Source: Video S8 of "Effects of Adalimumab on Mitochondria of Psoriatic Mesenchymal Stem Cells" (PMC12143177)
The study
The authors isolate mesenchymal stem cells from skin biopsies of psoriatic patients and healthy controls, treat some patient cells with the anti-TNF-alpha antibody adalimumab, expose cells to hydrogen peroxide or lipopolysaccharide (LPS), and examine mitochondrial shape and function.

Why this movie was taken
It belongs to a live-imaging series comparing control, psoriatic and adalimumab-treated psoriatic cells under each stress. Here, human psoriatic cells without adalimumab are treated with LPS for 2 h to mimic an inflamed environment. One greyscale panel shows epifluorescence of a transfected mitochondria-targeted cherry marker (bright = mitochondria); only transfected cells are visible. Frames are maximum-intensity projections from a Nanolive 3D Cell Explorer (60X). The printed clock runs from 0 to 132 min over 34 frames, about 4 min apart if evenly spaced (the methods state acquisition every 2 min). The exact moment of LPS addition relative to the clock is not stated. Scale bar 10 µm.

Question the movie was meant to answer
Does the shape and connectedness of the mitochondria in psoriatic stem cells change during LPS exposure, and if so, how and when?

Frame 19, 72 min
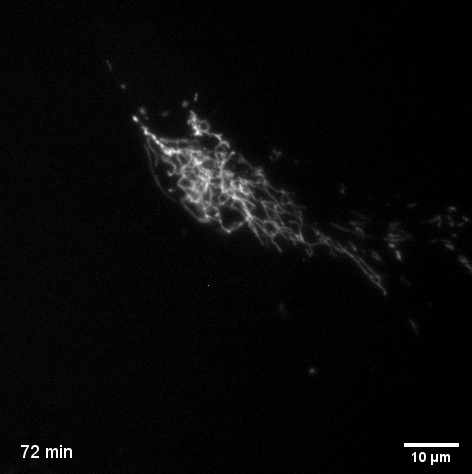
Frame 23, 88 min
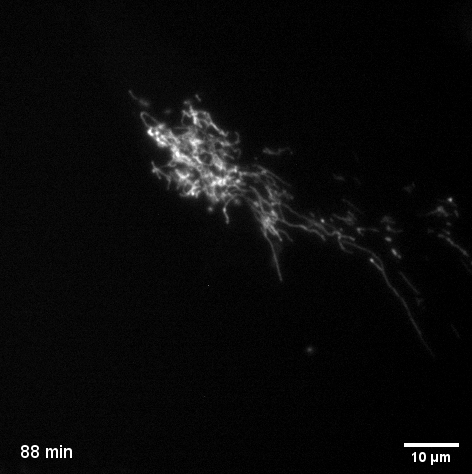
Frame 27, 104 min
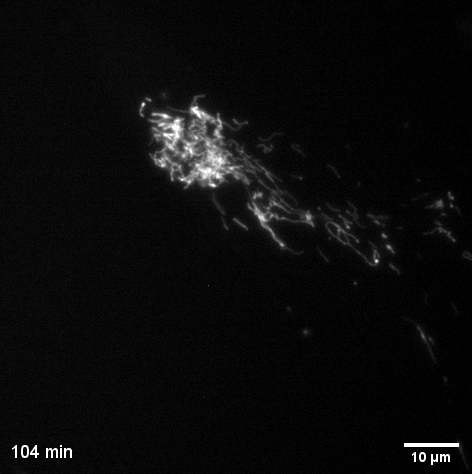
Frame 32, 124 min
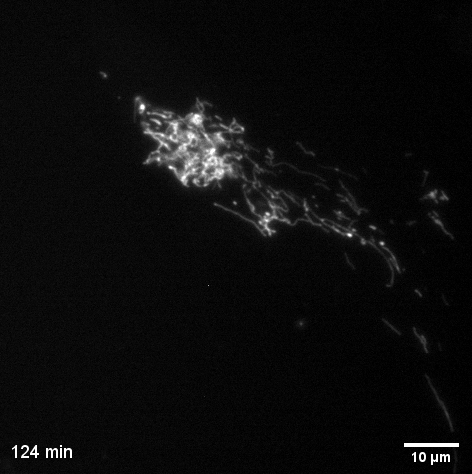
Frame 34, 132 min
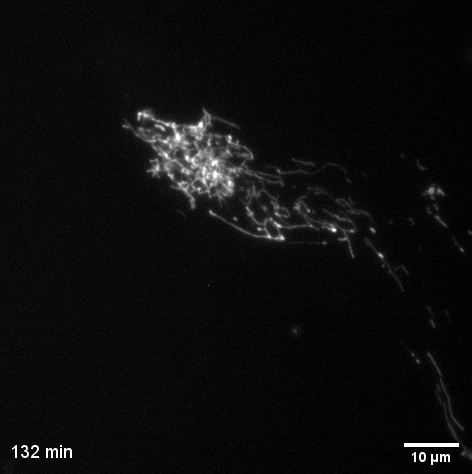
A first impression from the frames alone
A thread that grows from the dense mass appears to be handed over to the rear cluster, then repeatedly docks and undocks at the mass. At 116 min a thread projects from the mass. At 120 min it seems to span to the rear cluster. At 124 min the thread is attached at the cluster end and free at the mass end. It bridges again at 128 min and is free again at 132 min. Joining at one end followed by release at the other would transfer a segment of about 10 µm between two domains, so fission and fusion could move mitochondrial material as well as maintain length. The alternation is at the sampling limit, so no true period can be claimed.

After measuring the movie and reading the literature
A mitochondrial thread bridges, breaks and reconnects
In one cell, over the last 12 minutes, a mitochondrial thread appears to bridge two mitochondrial clusters in two frames and to have one end free in two others, which fits ordinary joining and splitting of mitochondria, while real fusion and any handover of material remain untested.

What cannot be tested comes first: the movie gives maximum projections 4 min apart, so it cannot show membrane fusion, matrix transfer, or that one thread is followed throughout.

Within that limit the alternation is in the pixels, for one thread in one cell. Two of the last four frames show a bridge and two show a free end. At 120 min a dim line joins the dense mass to the rear cluster. At 124 min the cluster-side thread ends freely, 3.3 µm from the nearest mass, with signal at about background beyond its tip. At 128 min the line runs into the mass, and at 132 min it is free again with a bright bulb, 2.2 µm away. Stage drift and repeated frames do not explain this.

The thread did not visibly grow out of the mass. Short loose rods lay there at 104-112 min, and at 116 min one abuts a brighter stub at a kink. The 120 min bridge has a node about as bright as its two flanks added, as two overlapping ends would give. That counts against a single handed-over thread, but also fits overlap without any fusion. Thread brightness changes between 120 and 124 min, so identity is not secure. The two free tips lie about 1.4 µm apart after correction for the mass; two events cannot establish a preferred site.

In the refractive-index movie of the same cell a sphere sits between mass and cluster and the thread skirts it. Both tips lie outside it, so it does not hide the gaps.

The full sequence was found in none of the four other fluorescence movies, in the regions inspected. Two show looser likenesses by eye: a control cell under LPS and a psoriatic cell under peroxide. My attempt to measure the first failed. With no unstressed movie, no link to LPS or psoriasis, for or against, can be drawn from these few cases.

The nearest opened paper, PMC3359327, already describes fusion followed by fission, and the reverse, as frequent in HeLa and fibroblast cells. Extending and retracting tubules are also known. Overlay can mimic connection, and touching mitochondria can couple without exchanging matrix. The source paper reports only a connected network and shows this cell at its first and last time points in Figure 2a.

I commit to ordinary joining and parting of mobile mitochondria, about 60%, with projection overlap or different threads the main rival. Nothing new remains beyond one example in a psoriatic stem cell. Photoactivation with fast 3D imaging would settle it.

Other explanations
1. Projection contact without fusion, or different threads in different frames, about 28%. For: maximum projection; crowded mass edge; the summed brightness at the 120 min node; the brightness change from 120 to 124 min. Against: the 132 min tip is sharp and bright and the gap is at background, not a blurred ghost. Not excluded; the first reader's own refutation (two different threads, or sliding past at another height) therefore still stands as possible.

2. Extension and retraction of a cluster-side thread (dynamic tubulation) alone, about 10%. For: the 132 min bulb; by hand calculation from a check its excess is roughly two thirds of the signal in the mass-side part lost since 128 min. Against: only a small bulb at 124 min, and a new stub on the mass at 132 min.

3. Occlusion by a refractile sphere, about 2%. It lies between mass and cluster in the RI movie, radius about 2.3 µm, and the thread skirts it. For: fluorescence inside it is lower (19-28) than in the ring (38-49). Against: both tips lie about 18 px from its centre, outside its 12 px radius, with the gaps on the far side. Optical distortion beyond its edge was not tested.

4. Stage drift or repeated frames: excluded. A focus change is unlikely because neighbours stay sharp.

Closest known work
Nearest opened: PMC3359327 (passages). HeLa and MEF cells show fusion-then-fission ('kiss and run') and fission-then-fusion, frequent, imaged every 15 s. Same kind of sequence; it differs in cell type and is quantified. What is left as new here: only one unquantified example in a psoriatic MSC.

PMC9725753 (passages): cycles of fission and fusion at the same ER-defined sites; tip-to-middle fusion was 63 of 85 control events, U-2 OS cells. Could account for rejoining near one place; ER not imaged here.
PMC7478960 (passages): thin tubules extend, retract and fuse, driven by KIF5B, and carry nucleoids.
PMC3486901 (passages): tip-to-tip and tip-to-side events, and false connections from overlay.
PMC3981180 (passages): contiguous mitochondria can couple electrically without matrix exchange; cites kiss-and-run with matrix exchange (Liu 2009, not opened).
PMC10052876 (opened, abstract passage only): a protein marking fission/fusion sites at tips and branch points.
PMC10998583 and PMC5056443: search abstracts only.

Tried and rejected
Stage drift, repeated frames and occlusion by the sphere as causes of the gaps. The 2 min RI movie could not fill the missing time points, because the thread is not resolvable there in the frames viewed. The automatic path trace wandered at frame 31 (hand-placed points used) and in S4 (not used). The S6 beading was dropped as a repeat. No report of this in LPS-treated MSCs in one search.

